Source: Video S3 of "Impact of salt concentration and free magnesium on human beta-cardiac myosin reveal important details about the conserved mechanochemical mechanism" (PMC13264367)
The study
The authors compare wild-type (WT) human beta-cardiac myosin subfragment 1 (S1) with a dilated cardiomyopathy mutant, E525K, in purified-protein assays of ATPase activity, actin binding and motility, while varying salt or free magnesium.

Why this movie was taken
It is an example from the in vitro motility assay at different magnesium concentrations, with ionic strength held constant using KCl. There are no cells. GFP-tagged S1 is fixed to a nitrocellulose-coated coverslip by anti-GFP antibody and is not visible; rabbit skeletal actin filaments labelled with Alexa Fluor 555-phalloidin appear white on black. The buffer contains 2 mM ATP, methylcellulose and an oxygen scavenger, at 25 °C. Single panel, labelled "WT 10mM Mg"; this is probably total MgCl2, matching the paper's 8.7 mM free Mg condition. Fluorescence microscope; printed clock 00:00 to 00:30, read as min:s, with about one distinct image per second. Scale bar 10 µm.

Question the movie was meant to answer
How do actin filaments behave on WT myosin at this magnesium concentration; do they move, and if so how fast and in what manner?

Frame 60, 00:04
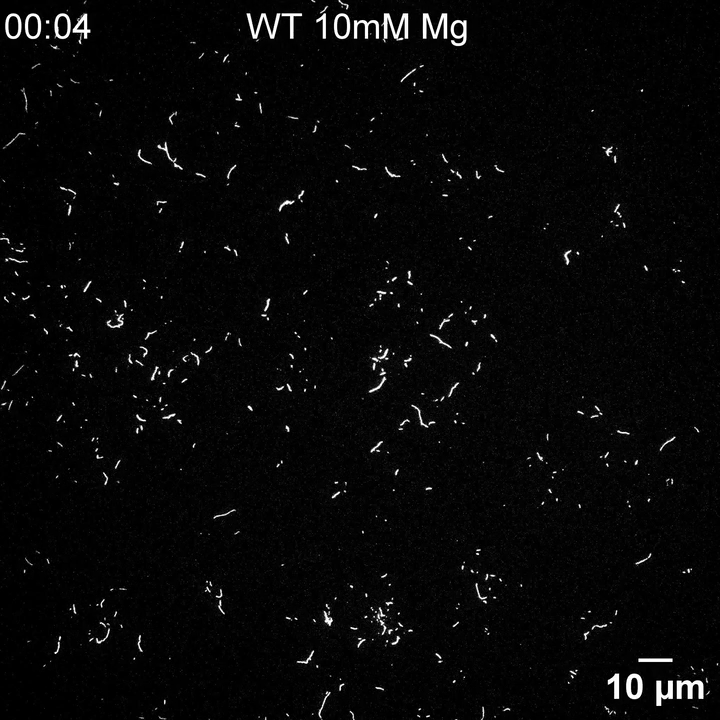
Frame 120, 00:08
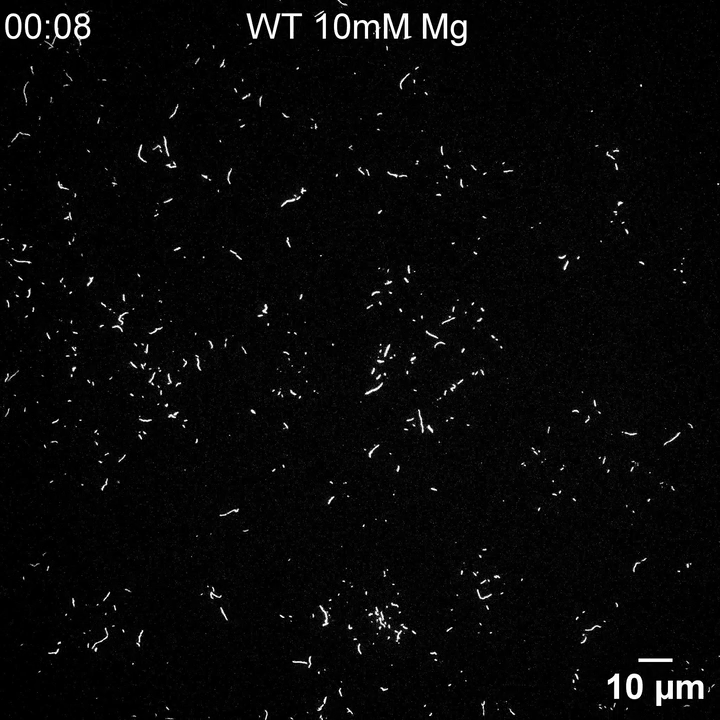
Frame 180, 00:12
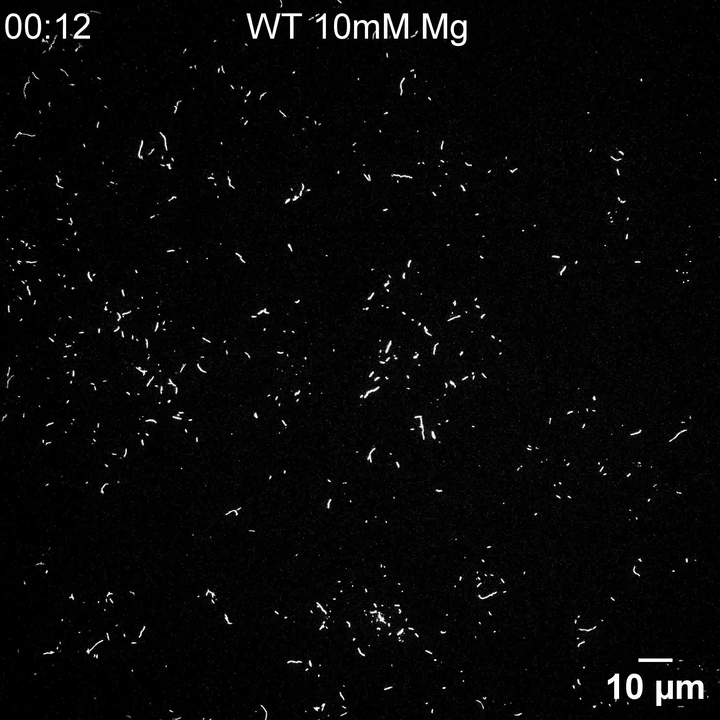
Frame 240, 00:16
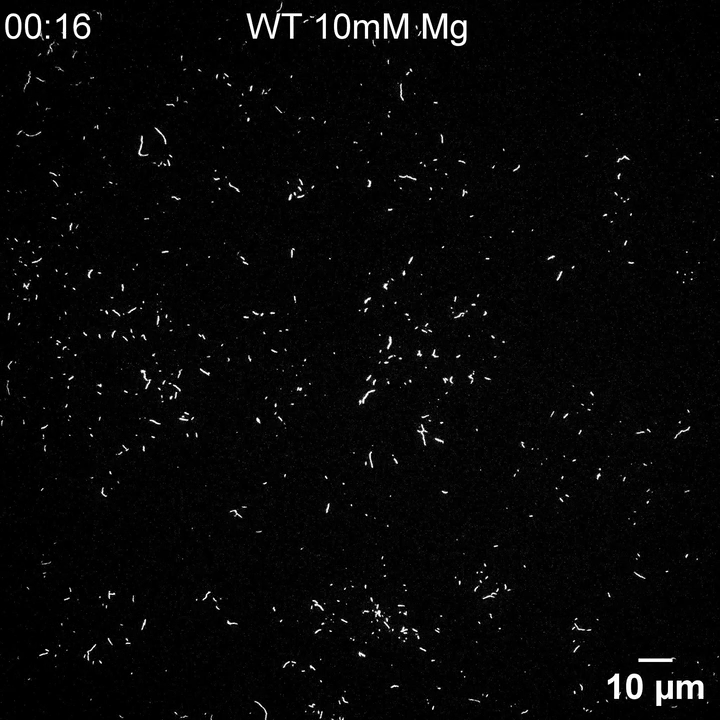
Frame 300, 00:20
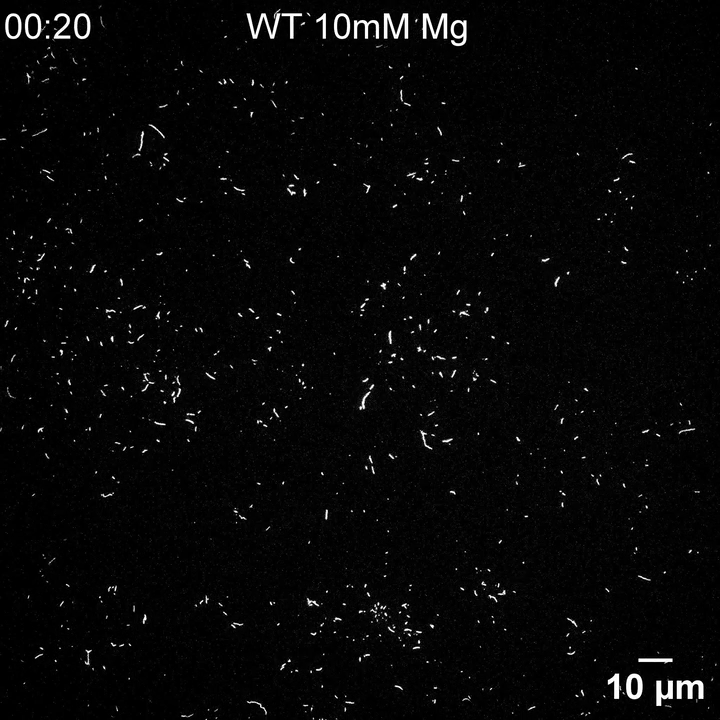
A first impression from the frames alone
An apparent unfolding may be two antiparallel actin filaments sliding apart. Seen: a bright upright rod crumples by about 00:08, re-extends roughly at right angles to its first axis by 00:12-00:13, and is a row of short pieces by 00:14. From about 00:14 to 00:19 the left pieces seem to drift left and the right piece right, judged by eye. Known: all parts of one polar filament should be driven in the same head-to-tail sense along its path. Inference: after straightening, pieces of a single filament should keep travelling in one direction, so opposite drift suggests the rod held at least two filaments of opposite polarity, which the heads telescoped apart. The notes read this as slack being pulled out of one folded filament. A U-turn by one piece or a slow piece being left behind could also explain it.

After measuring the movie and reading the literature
Broken actin pieces leave one track both ways
A bright actin rod gliding on heart myosin shortens, bends and comes apart, and its pieces do move off in opposite directions, but the whole rod had been travelling one way, so the pieces turned apart at its front and were not two opposite-facing filaments sliding past each other.

The first reader saw a bright actin rod crumple, re-extend at right angles and end as pieces drifting apart, and proposed two opposite-polarity filaments telescoped by the myosin. The event is real; for this rod the explanation fails. Polarity was not marked and the rod is partly saturated, so neither polarity nor filament number is measured directly.

The rod is about 4 µm long and travels down its own axis from the start. Its upper end moves down at about 0.35 µm/s for thirteen seconds, and a kymograph contains downward tracks only. Material ahead of it had already parted into one piece going left and one continuing down. The front then slows near the same place while the rear keeps coming: the rod shortens from about 15 to 10 px and brightens into the 'hook'. Two legs grow from its lower end, and by 16 s separate pieces head left, right and down-left at 0.37-0.54 µm/s, close to the field median of 0.41 and the paper's 386 nm/s.

Antiparallel filaments should slide through each other: one must climb the rod and leave from the top as the structure lengthens. Nothing climbs. When I added an artificial piece climbing at field speed, the top edge reversed in all six settings, ending 15-22 px above the real edge. The right-going piece leaves from the bottom. The polarity argument binds only an intact filament; separated pieces each follow their own leading tip.

Is this common? Of 61 tracked separations, 23 diverge by more than 90 degrees, against 2-6% of unsplit tracks turning that far. This is weaker than it looks. Viewing all 23, only 4 are clear breaks of one isolated filament, at least one is two filaments passing, and the rest are ambiguous. Among 9 with a measurable parent heading, only 3 have both pieces within 90 degrees of it and 2 have a piece beyond 120. Elsewhere in the field, crossings or opposite-polarity contacts are therefore not excluded.

The jam-and-buckle mechanism is inferred. The rod may be one filament or several of the same polarity: it is 1.3-1.5 times typical brightness per length but not exceptional for its length, and its intensity is accounted for by three daughters.

The 1 mM Mg movies are too fast to test; E525K at 10 mM gave 2 divergent splits of 7, one ambiguous by eye, one not viewed. The source paper reports velocities only. Buckling, fragmentation, tip steering and obstacle pinning are established. This is an ordinary example of known behaviour.

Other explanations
1. Antiparallel filaments telescoping (about 5% for this rod). Predicts a part moving UP, leaving the top, and a lengthening structure. Observed: no upward track although the test detects an injected one, the rod shortens, and the right-going piece leaves from the bottom. Left open: a piece that is hidden and nearly static until after img 6. Not excluded for other splits in the field.

2. Same-polarity bundle splaying at the front (about 35%; a sub-case of one-way gliding). For: rod 1.3-1.5 times median brightness per length, wider (2.9 vs 2.1 px), both legs visible together in img 8-13. Against: about 9-24% of length-matched objects are as bright, and a buckled elbow also gives two legs.

3. Slack pulled out of one folded filament (about 8%). For: it compacts, then extends. Against: the early rod is straight and translating, and it ends as separate pieces on different paths.

4. A slow piece left behind (about 1%): all pieces move 0.37-0.54 µm/s.

5. Drift, repeated frames or splicing (<1%): checks.

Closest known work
Nearest: PMC7948409 (passages opened), skeletal HMM gliding assay. Same: states that myosin forces shear, buckle and sever gliding actin, that fragmentation raises filament number and shortens filaments, and that leading-tip fluctuation steers filaments. Differs: gelsolin study, HMM, no split-direction counts in the passages read. What is left as new here: only one well-tracked example on cardiac S1 at high Mg.
PMC3545444 (passages opened). Same: compression buckles and breaks single actin filaments, with brightening beside the break. Differs: myosin filaments on membrane-bound actin, breakage at about 1 µM ATP or less.
PMC12056559 (passages opened). Same: surface defects or inactive motors can pin one end of a gliding filament, which then buckles. Differs: simulation; breakage not addressed in the passages read.
PMC6494787 (passages opened). Same: dead heads are obstacles to sliding. Differs: about removing them.

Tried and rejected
Antiparallel telescoping by kymograph: no upward track; injected upward mover is detected in 6 of 6 settings. Brightness per length as a filament count: rejected, saturation and wide spread. My earlier use of '23 of 61' as evidence that single filaments break and diverge: narrowed after viewing all 23 (4 clear, at least 1 crossing) and after the 3-of-9 heading result. Split tracking in the 1 mM Mg movies: 0 linked splits, though the tracker finds 61 in the main movie. Object counts, first/middle/last: S1 245/334/373, S2 420/477/483, S3 322/469/542, S4 470/520/456, with upper-range lengths falling in all; no Mg effect claimed from one movie each. Nine literature searches found no report of antiparallel actin pairs telescoped in a gliding assay.

